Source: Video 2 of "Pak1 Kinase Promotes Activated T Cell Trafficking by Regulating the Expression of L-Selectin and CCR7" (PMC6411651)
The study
The authors compare activated CD4+ T cells (T cell blasts) from wild-type mice and from mice lacking Pak1 in T cells, and test what Pak1 does in their traffic from blood to lymph nodes.

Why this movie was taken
It is the wild-type reference; a companion movie shows Pak1-deficient cells. Dye-labelled blasts were injected into a vein of an anaesthetised C57BL/6 mouse, and its surgically exposed inguinal lymph node was imaged by two-photon intravital microscopy about 15 min after injection. Green: wild-type T cells (cytosolic dye). Blue/cyan: high endothelial venules (HEV), labelled with injected anti-PNAd antibody. Any faint red is not explained by the labels. Single panel, opening with a title card. The printed clock is in min and s, reading 18:59 in the last frame; its zero point and the frame interval are not stated. The scale bar in the frames is 15 µm (the legend says 50 µm). Many frames are repeats.

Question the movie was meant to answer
How do wild-type T cells behave at the HEV wall, and do they change position relative to it, where and over what time?

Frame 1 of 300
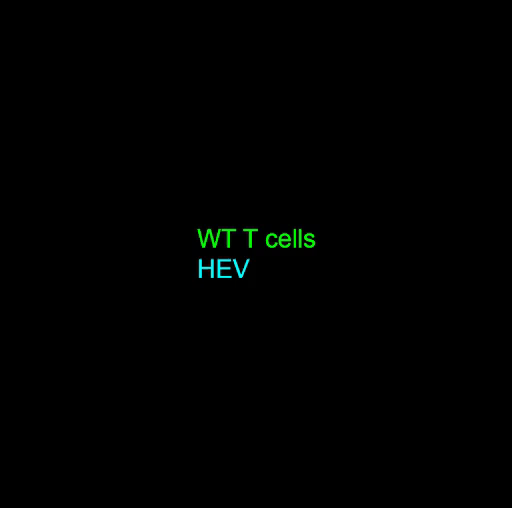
The system is the entry gate of a lymph node: activated wild-type CD4+ T cells travelling in blood, and the high endothelial venules (HEVs) through which they can leave it. From other work, the tall endothelial cells of these venules display PNAd, sugar ligands that L-selectin on T cells grips weakly, so the cells roll. CCL21 on the endothelium then signals through CCR7, switching the integrin LFA-1 into a state that binds ICAM-1 firmly. Arrested cells spread, crawl and squeeze through the endothelium and basement membrane into the tissue, typically within minutes, and may pause in the wall on the way. Each step after arrest needs rapid actin remodelling. Pak1, a kinase acting downstream of Rac and Cdc42, is a plausible regulator of adhesion or motility here, and these Pak1-sufficient cells set the normal baseline.

The cytosolic dye will report each T cell's position and shape, and anti-PNAd will outline the HEV, so the test is whether cells move from lumen to wall to surrounding tissue, and how quickly. This frame is only a title card naming the two labels. No cell or vessel is visible yet, so the state of the system cannot be judged.

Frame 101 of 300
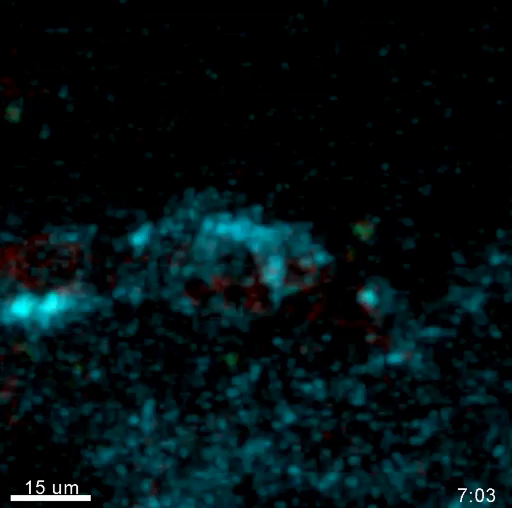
The venule that T cells must cross is now in view at 7:03, and its endothelium carries PNAd, the ligand for L-selectin capture. Anti-PNAd marks it in patches: a strong stretch of wall at one end, a broken arch farther along, and isolated bright spots. The gaps may reflect uneven PNAd between endothelial cells, or a thin optical section cutting a curved vessel, so lumen and tissue cannot be separated with confidence everywhere.

No brightly dyed T cell is clearly attached to this wall. The few dye-positive spots are dim; one lies just beyond the end of the arch, others farther off. By the printed scale they are only about 3–4 µm across, small for whole blasts, so they could be cell edges grazing the focal plane or fragments; the legend's 50 µm scale would make them cell-sized. With only the title card before it, this frame cannot show rolling, arrest or crossing; it sets the landmarks for later positions.

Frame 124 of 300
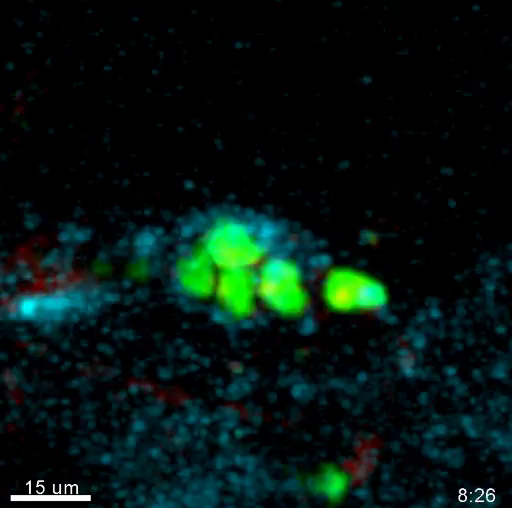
Wild-type T cells are now arriving from the blood and gathering at the HEV. One lies outside the venule at 7:57; at 8:01 it is gone and the first brightly dyed cell already sits under the PNAd arch. They could be the same cell, carried about 35 µm in 4 s, far too fast for crawling, through a vessel that anti-PNAd does not show. At 8:26 five cells occupy the arch and the space just beyond it. Crawling T cells typically cover only about 10 µm/min, so flow probably delivered this burst; the PNAd landmarks hardly move, which argues against a focus jump.

A cell has held the first arrival's position, within about 2 µm, for 25 s by now, most of that time alone. If it is one cell, its grip resists flow, as expected for LFA-1–ICAM-1 arrest, though slowed flow could also hold it. The cells fill the space the arch bounds, so they are probably in the lumen or against its wall. Overlap with PNAd does not prove entry into the endothelium, and no exit is visible.

The blasts measure about 9–10 µm by the printed bar, a plausible size, so the legend's 50 µm is probably wrong and the earlier dim spots were not whole cells in focus.

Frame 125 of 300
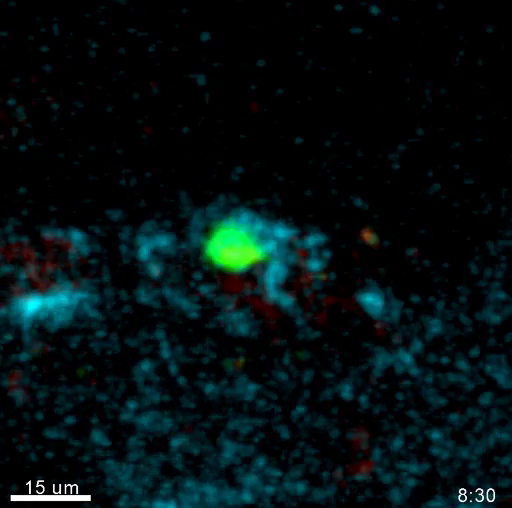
One wild-type T cell holds at the HEV wall while the rest of the burst leaves, a separation of firmly attached cells from loosely held ones. Between 8:26 and 8:30, four of the five cells vanish, but the one under the PNAd arch stays within about a micrometre of its place. Crawling would carry a cell less than 1 µm in 4 s, so the others were probably swept on by flow, though a move out of the plane is possible. The main PNAd landmarks stay put, which argues against a focus shift.

The remaining cell has now occupied this site for about 29 s, if it is the first arrival seen at 8:01. Crowding does not explain its hold, and if flow removed its neighbours, stalled flow does not either. This favours integrin-mediated arrest, although LFA-1 is not imaged. The cell is still rounded, with a short point toward the adjacent PNAd that was already present at 8:26. It has not visibly spread, crawled or crossed the wall.

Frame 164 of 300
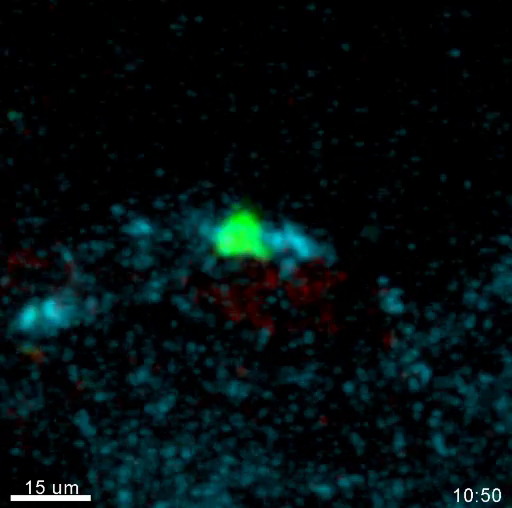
The arrested T cell has shifted from simply holding on to remodelling its shape against the HEV wall, and it is probably starting to work its way into the endothelium. Its short point toward the neighbouring PNAd persists at 8:51 but is gone by 9:16, as if the cell had probed and withdrawn. From 9:42 it becomes angular, and by 10:25 it is a wedge with a broad base toward the presumed lumen and a narrower end reaching outward. At 10:50 that tip meets the outer edge of the PNAd band, which flanks the cell on both sides.

The cell body has moved only about 3 µm in 140 s, little more than the drift of the landmarks, so this is reshaping with little crawling. Such polarisation normally needs actin remodelling, though neither actin nor Pak1 is imaged. Overlap in depth could mimic insertion, and the cell has not left the wall. If it is the first arrival, it has now been held for over two and a half minutes, strengthening the case for firm arrest.

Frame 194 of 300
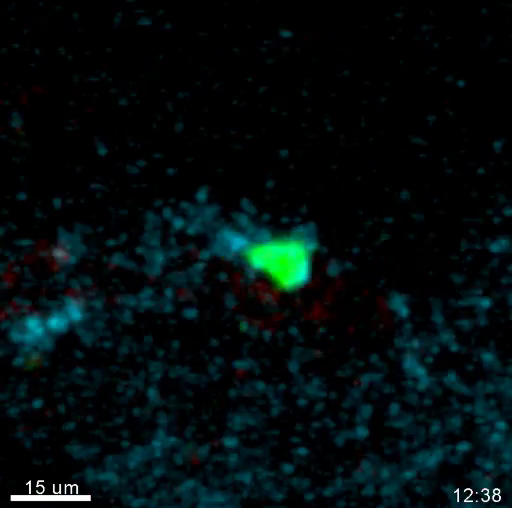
The T cell has switched from holding its place to crawling, and it probably moves along the inner face of the HEV wall rather than through it. Until about 11:26 it shifts little, its narrow end still reaching outward. It then withdraws that end and advances along the arch, faster toward the end, covering about 7 µm after 11:26 and 9 µm since 10:50, of which wall drift explains only 1–2 µm. By 12:38 the wedge has inverted: the broad side lies against the PNAd and the narrow end points toward the presumed lumen. This weakens my earlier reading that it was working into the endothelium; the outward tip more likely probed the wall without committing.

In other vessels, such crawling depends on integrin bonds renewed at the front and released at the rear, with actin driving the advance, and may help a cell search for an exit site. A push from flow is possible, but the slow pace fits crawling. PNAd still overlaps the cell's edge, so partial insertion remains possible, but it has not exited.

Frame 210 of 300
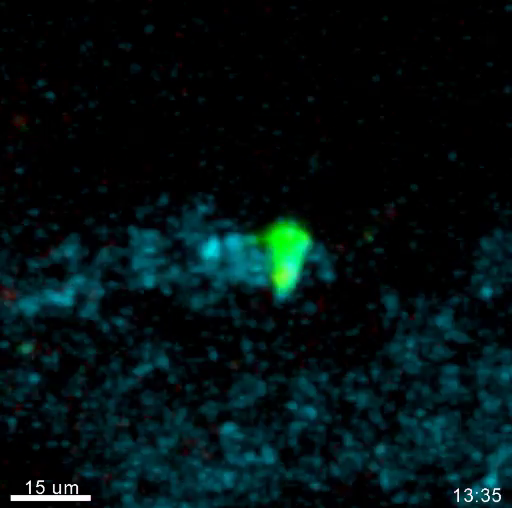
The T cell has stopped crawling and is now pushing across the HEV wall, probably the start of transmigration. From 12:38 to 13:35 its centre barely moves along the arch, but its outer edge advances about 3 µm, while the wall itself shifts outward by less than 1 µm. The cell first extends an outward corner, narrows into a column by about 13:17, then becomes a club about 14 µm long. Its broad head now reaches the outer margin of the PNAd band or slightly beyond, while its tapered tail still points toward the presumed lumen, alongside the PNAd stalk that has hung from this part of the arch since the first view.

PNAd flanks the cell on both sides, as expected if it is squeezing through the endothelium. In other systems, actin drives the leading part forward and myosin contraction pulls up the rear, with the stiff nucleus often slowing passage; none of these is imaged here. Overlap in depth could still mimic insertion, and the tail has not cleared the wall. If this is the first arrival, committing to cross took about five minutes.

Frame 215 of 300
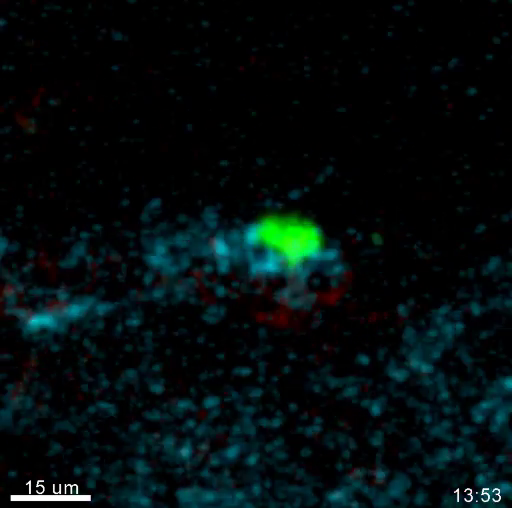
The T cell is finishing its passage through the HEV wall: most of its body now lies at the outer side, and it is pulling in its rear. By 13:39 the leading end sends a lobe sideways along the outer margin of the PNAd, and the head broadens to about 12–13 µm, while its outer edge gains only about 1 µm. The dye-filled tail shortens in steps, cutting cell length across the wall from about 14 to 10 µm in 18 s. This broad head on a narrow neck fits a cell squeezed through a tight gap, and the sideways spread could mean the basement membrane is resisting it. Myosin contraction probably draws in the tail.

As the tail withdraws, a dye-poor, PNAd-positive stalk stands out where it lay, distinct at 13:46 and fainter at 13:53. This stalk was already part of the wall at 7:03, before any cell arrived, so the tail had been lying along a standing fold or septum of endothelium; the cell did not pull it out. The PNAd pattern also shifts, so a change of plane could exaggerate the retraction. The cell still touches the PNAd, so it has not left the wall.

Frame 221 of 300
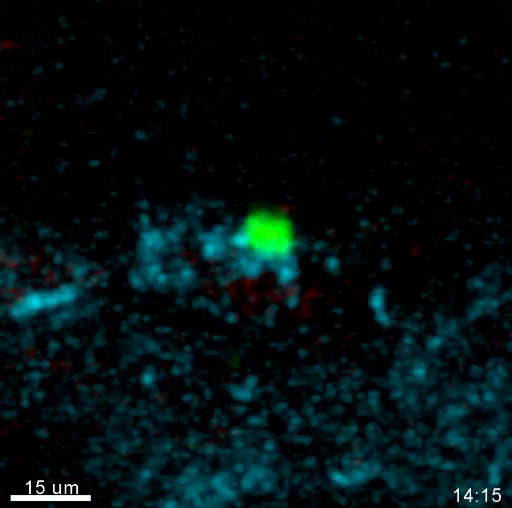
The T cell has probably cleared this stretch of endothelium with its whole body and is pausing against the outer face of the HEV. Its short neck is absorbed first, and by 14:04 the cell has a flat base. The sideways lobe then retracts, so by 14:07 the cell is compact, and at 14:15 it is about 10 µm across instead of 13. With no visible tail and PNAd now beneath and beside it but little beyond, the cell seems to have passed through rather than slipped back. Its centre shifts by only 1–2 µm more than the wall does, much of that from the lost lobe, so it is not yet migrating away.

This rounding probably reflects release from the tight gap and a loss of polarity before it repolarises. The basement membrane and reticular cell sheath may still hold it, though neither is labelled. A plane change could also shrink its profile.

The PNAd stalk is distinct again from 13:57 to 14:11, on the lumen side of the cell. It persists without the cell's tail, as expected of a standing part of the wall, so it helps place the cell beyond the wall but does not itself record the passage. If this is the first arrival, reaching this side took about six minutes.

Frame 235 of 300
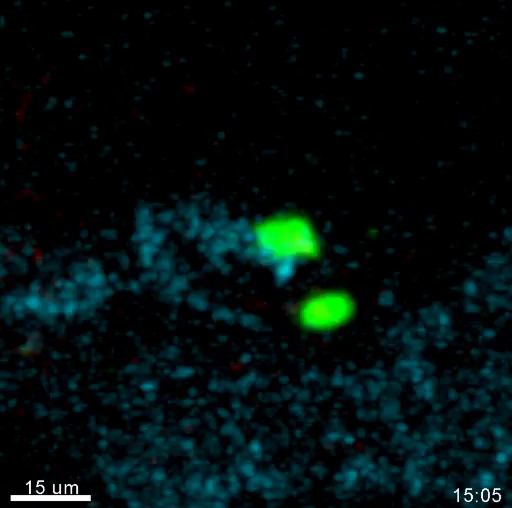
Blood has delivered a second T cell past the first one, through a path that seems to cross the HEV wall. At 15:01 a chain of stretched, dye-filled profiles about 35 µm long runs from outside the arch, past the first cell's rear, into the presumed lumen; it is absent at 14:55 and gone by 15:05. It is either a string of cells or one cell caught repeatedly as it moved, and flow, not crawling, must explain the speed. Its inner end lies within 2 µm of where a smooth oval cell, the second arrival, rests at 15:05, about 6 µm inward of the first. So a feeding vessel probably joins the venule here, or passes above or below it.

That weakens my claim that the first cell is outside: it may instead lie in or beside the mouth of that vessel. The burst did not carry it away, so it is firmly held or shielded by endothelium.

The first cell itself is repolarising. It stretches from about 10 to 12 µm by 14:47, extending a blunt front along the wall, and its rear follows by 15:05, a net shift of about 3 µm in 50 s while the wall hardly moves. Front before rear fits actin-driven extension followed by contraction. The second cell shows no visible PNAd contact yet.

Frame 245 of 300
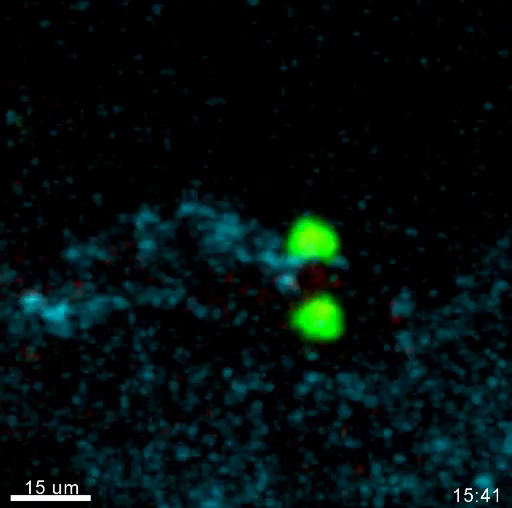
The first T cell is completing another crawling stride along the far side of the PNAd, while a second is now holding on inside the presumed lumen. The first cell's front advances about 4 µm along the wall by 15:30 and then stops. Its tapered rear, still overlapping PNAd at 15:30, is drawn in mainly from 15:23 onward, leaving a compact cell by 15:41. The net shift of about 5 µm in 36 s exceeds the wall drift of about 1 µm and is a normal crawling pace; actin extension and myosin-driven retraction probably power it. The PNAd strand lies between it and the luminal side, so it is beyond that piece of wall. Whether it is in the perivascular space, guided by the sheath, or in a joining vessel remains open after the stream of cells at 15:01.

The second cell stays within about 2 µm as it rounds up from an oval, then shows a slight corner toward the PNAd stalk. Its persistence now suggests arrest, probably on endothelium above or below this plane, unless local flow has stalled.

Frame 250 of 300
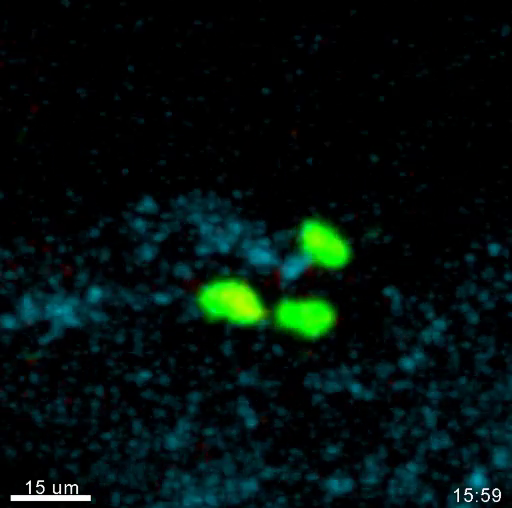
The second T cell has begun to polarise and creep at its holding site, while blood has probably delivered a third beside it. The second cell turns from round to teardrop by 15:45. Its pointed end advances about 3 µm toward the space under the arch by 15:52 and then stops, as the far end follows by about 1.5 µm. The wall is nearly still meanwhile, so active spreading on the endothelium, probably through integrin bonds and actin, is likelier than passive sliding, although flow could help stretch it.

The third cell, absent at 15:52, fills that space at 15:59. It overlaps faint PNAd on the opposite side and almost touches the second cell. Its elongated, tapered form may reflect shear or early contact, but one view cannot establish arrest.

The first cell stretches to about 11 µm along the far side of the PNAd, away from the arch, and moves about 2 µm, a slow crawl. A PNAd stalk still meets its inner side, so it has repolarised without leaving the wall.

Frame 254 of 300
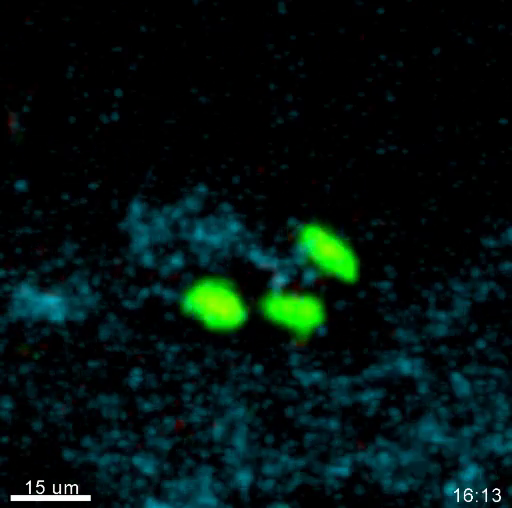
The third T cell has probably arrested in the HEV, since blood flow has not carried it away during 14 s. By 16:03 its pointed end draws back from the second cell and its body settles about 2–3 µm farther along the lumen. The wall drifts the same way by only about 1.5 µm over the interval, so part of this is the cell rounding and settling; it then holds still. It is therefore not simply held by contact with its neighbour. Weak local flow could still help retain it.

The second cell also keeps its place relative to the drifting wall, with the PNAd strand reaching its outward side. By 16:13 it extends a narrow, roughly 2 µm point away from that strand, toward the presumed lumen. This could be an actin-driven probe or a trailing tip; one brief view cannot decide, and it shows no entry into the wall.

The first cell lengthens from about 11 to 14 µm beyond the PNAd. Its front advances against the wall drift while its rear lags, beside PNAd, as expected for front-led extension before retraction. It is still at the wall.

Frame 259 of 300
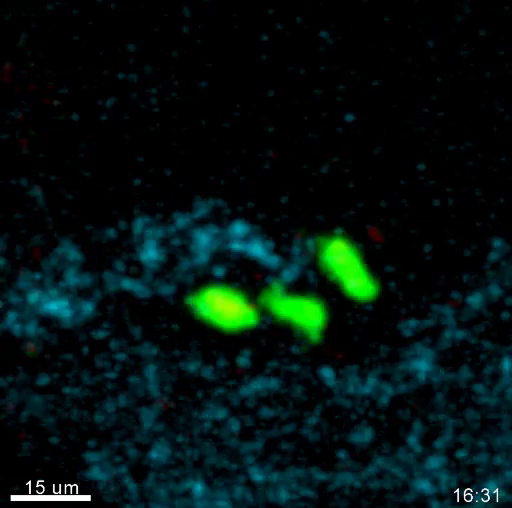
The second T cell is polarising between wall and lumen, extending a lobe that may be its first probe of the HEV wall. From 16:20 its outward corner grows alongside the PNAd strand, and by 16:31 it forms a distinct lobe, while the opposite point persists and lengthens. The cell stretches from about 12 to 14 µm and its middle narrows, but its centre stays put. A persistent inward point with an outward lobe fits a trailing tail behind an actin-driven front. The first cell withdrew a similar probe, however, so this does not yet show entry.

The third cell remains held. It lengthens slightly until it nearly touches the second, which may be spreading on the endothelium.

The first cell is now moving forward with its whole body, about 3 µm beyond wall drift in 18 s, a normal crawling pace. Its rear pulls away from the neighbouring PNAd, opening a small gap, so it may be loosening from the wall. Its front heads past the arch's end toward the level of the luminal cells, so its outside position depends on an unseen curve of the wall.

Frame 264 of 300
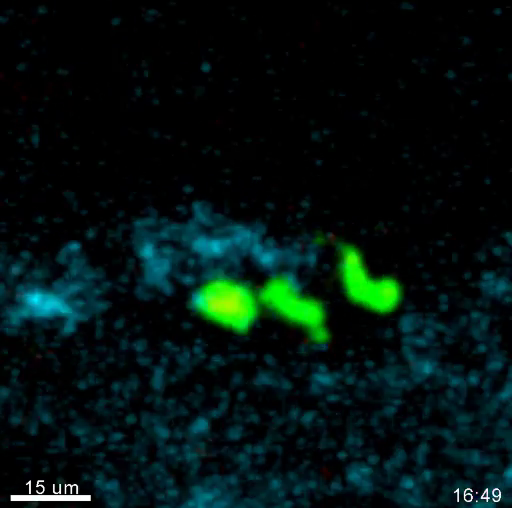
The first T cell is steering as it pulls off the HEV wall. Its front turns between 16:31 and 16:42, away from the two luminal cells, and advances about 4 µm by 16:49, bending the cell into an L. The rear narrows and draws away from the PNAd, leaving faint dye-filled specks at the arch's end. This is probably a thin tail or membrane remnant still stuck to its last contact, as expected when actin drives the front faster than rear adhesions release. The turn eases my concern that it was heading back toward the lumen, though the venule's unseen curve leaves its position unsettled.

The second cell's outward lobe broadens against the PNAd strand while its inward end thins to a small knob. This strengthens the reading of an outward front and trailing tail, but the outer edge gains only 1–1.5 µm, so it is not yet crossing.

The third cell, held for 50 s, keeps nearly the same length, about 13–14 µm, with PNAd overlapping its far tip. It is staying attached without polarising.

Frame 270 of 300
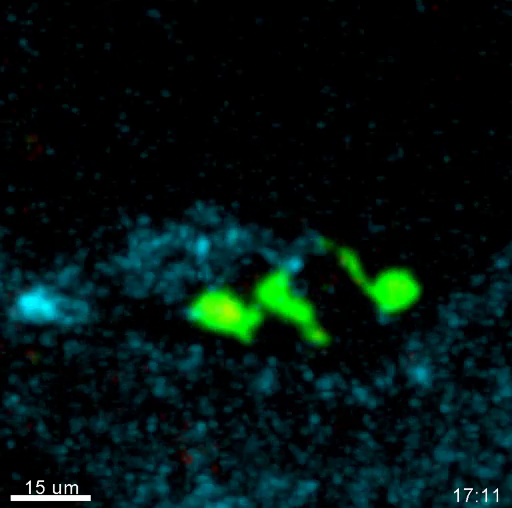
The first T cell is stretching away from its last grip on the HEV wall while its rear stays anchored there. From 16:49 to 17:11 its front advances about 3.5 µm as the rear thins from a thick arm to a tail roughly 2 µm wide and 13 µm long, and the front swells into a round, 9 µm body. Most cytoplasm has therefore moved forward while rear adhesion release lags. The specks at the arch's end now connect to this tail, so they were not a shed remnant. The pace fits crawling, but a round body on a thin tether could also be a luminal cell pulled by flow, so its outside position remains uncertain.

The second cell's outward lobe narrows and gains about 2 µm along the PNAd strand while its inward tip stays put, suggesting deeper probing of the wall without crossing.

The third cell, still held, extends a blunt lobe that meets or overlaps the second from about 17:00. This suggests active spreading rather than weakening adhesion.

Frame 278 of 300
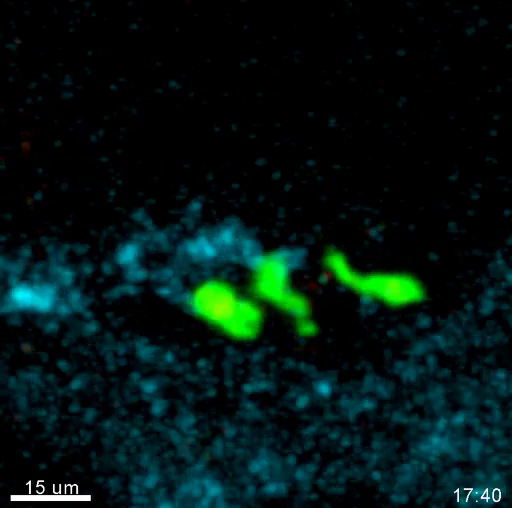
The first T cell is refilling its thin tail and loosening, but has not clearly released, its rear hold near the HEV wall. Between 17:14 and 17:22 the tail thickens and its tip draws back by about 1 µm, leaving a small gap to the PNAd at the arch's end, while the round body becomes a spindle with a pointed front. The tip then stays near that spot as the wall drifts the other way by about 1.5 µm, and the front makes a net gain of 2–3 µm. Dye returning to the tail fits cytoplasm flowing back from a relaxing front or a tail starting to contract. The cell's slow, steady position is what a self-driven crawler would show, but because its rear may still hold, it does not exclude a tethered cell in flow.

The second cell's outward end now meets the PNAd band, with PNAd on both sides. It gains about 2 µm beyond drift and its tail remains inward: deeper probing or early insertion, not yet crossing.

The third cell merges its two lobes into one blunt end and separates slightly from the second, remodelling while still held.

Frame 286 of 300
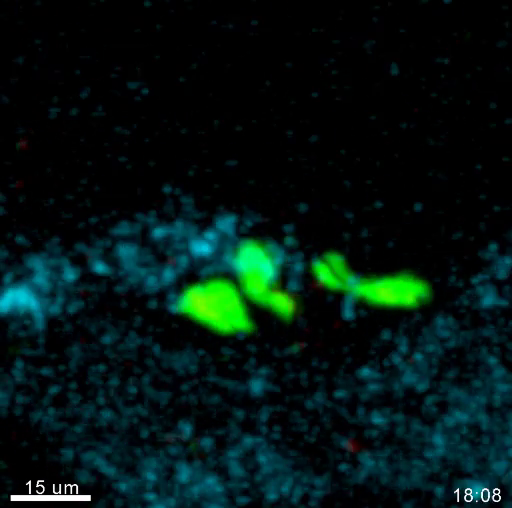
The second T cell is pushing deeper into the HEV wall, now the clearest candidate for a second crossing. From 17:50 PNAd signal increasingly overlays its outward head, which swells to about 7 µm above a narrow waist. The small knob on its inward tail is absorbed by 17:58, and the tail shortens by about 3 µm by 18:05. The outer edge gains only about 1–2 µm beyond wall drift. This fits cytoplasm moving forward into the endothelium as myosin probably draws in the rear. Overlap in depth could look similar, and the tail has not crossed.

The first cell lengthens modestly to about 21 µm by 18:05, its front edging forward while its rear stays near the wall. At 18:08 PNAd meets its pinched, dye-poor neck and its rear looks split, but in this one view every cell and the strong PNAd patch are enlarged and displaced, so tissue motion probably doubled the image; the fork is not evidence of a real branch.

The third cell, held for over two minutes, reaches a tongue toward the presumed lumen, about 17 µm long in all by 17:50–17:58. It draws it back to a 14 µm teardrop at 18:05, so it is polarising without advancing.

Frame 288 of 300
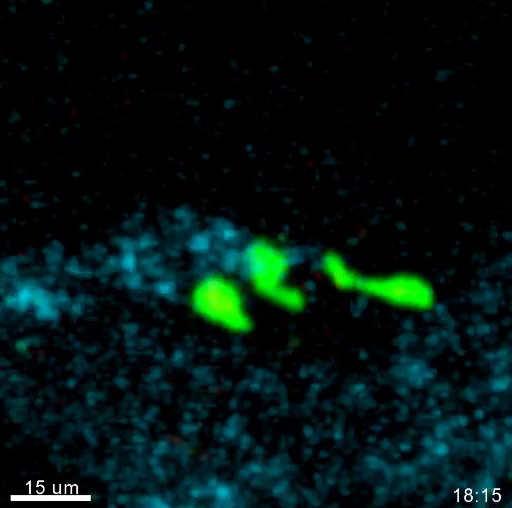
The three T cells return to the shapes they had at 18:05, so little in the system has changed since then. The first cell's rear is again one narrow arm by 18:15, and all three outlines are slimmer; this confirms that tissue motion blurred the view at 18:08 and that the forked rear was not a real structure. Compared with 18:05, its front has gained about 1 µm while its rear stays in place near the wall. The neck is still thin and relatively dye-poor beside a faint PNAd strand, which may mark a tight spot, but the evidence for a grip there is slight.

The second cell's head is still partly overlaid by PNAd. Its inward tail has drawn up by another 1–2 µm since 18:05, with little further outward advance, as expected if the rear is being pulled into a cell whose front is pausing in the wall.

The third cell is a teardrop with its tail toward the presumed lumen, about 13 µm long and almost unchanged since 18:05. It holds its polarity but has not entered the wall.

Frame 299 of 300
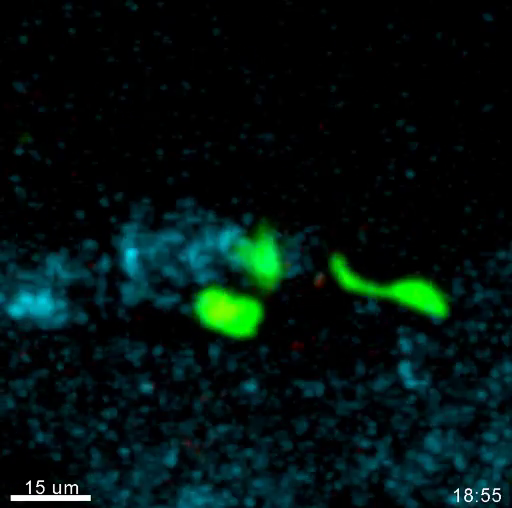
The second T cell draws its rear into the HEV wall, the strongest sign yet that it has entered the endothelium. Its inward tail thins and disappears between 18:15 and 18:30, leaving a compact body within the PNAd band; a faint tip then reaches about 2–3 µm farther out by 18:55. Myosin probably pulls in the tail as actin extends the front. The body also dims and blurs, so movement in depth may exaggerate the change, and no exit is visible.

The third cell sprouts a second lobe at 18:33 beside its tail, and the notch between them fills by 18:48. It is therefore losing its teardrop polarity and spreading again, still held outside the band.

The first cell's front gains about 3 µm while its rear follows by roughly half that. Dye now fills its neck continuously, so the pinch was not a lasting constriction. More than ten minutes after the first arrival, this cell, if the same one, is still only leaving the wall region.

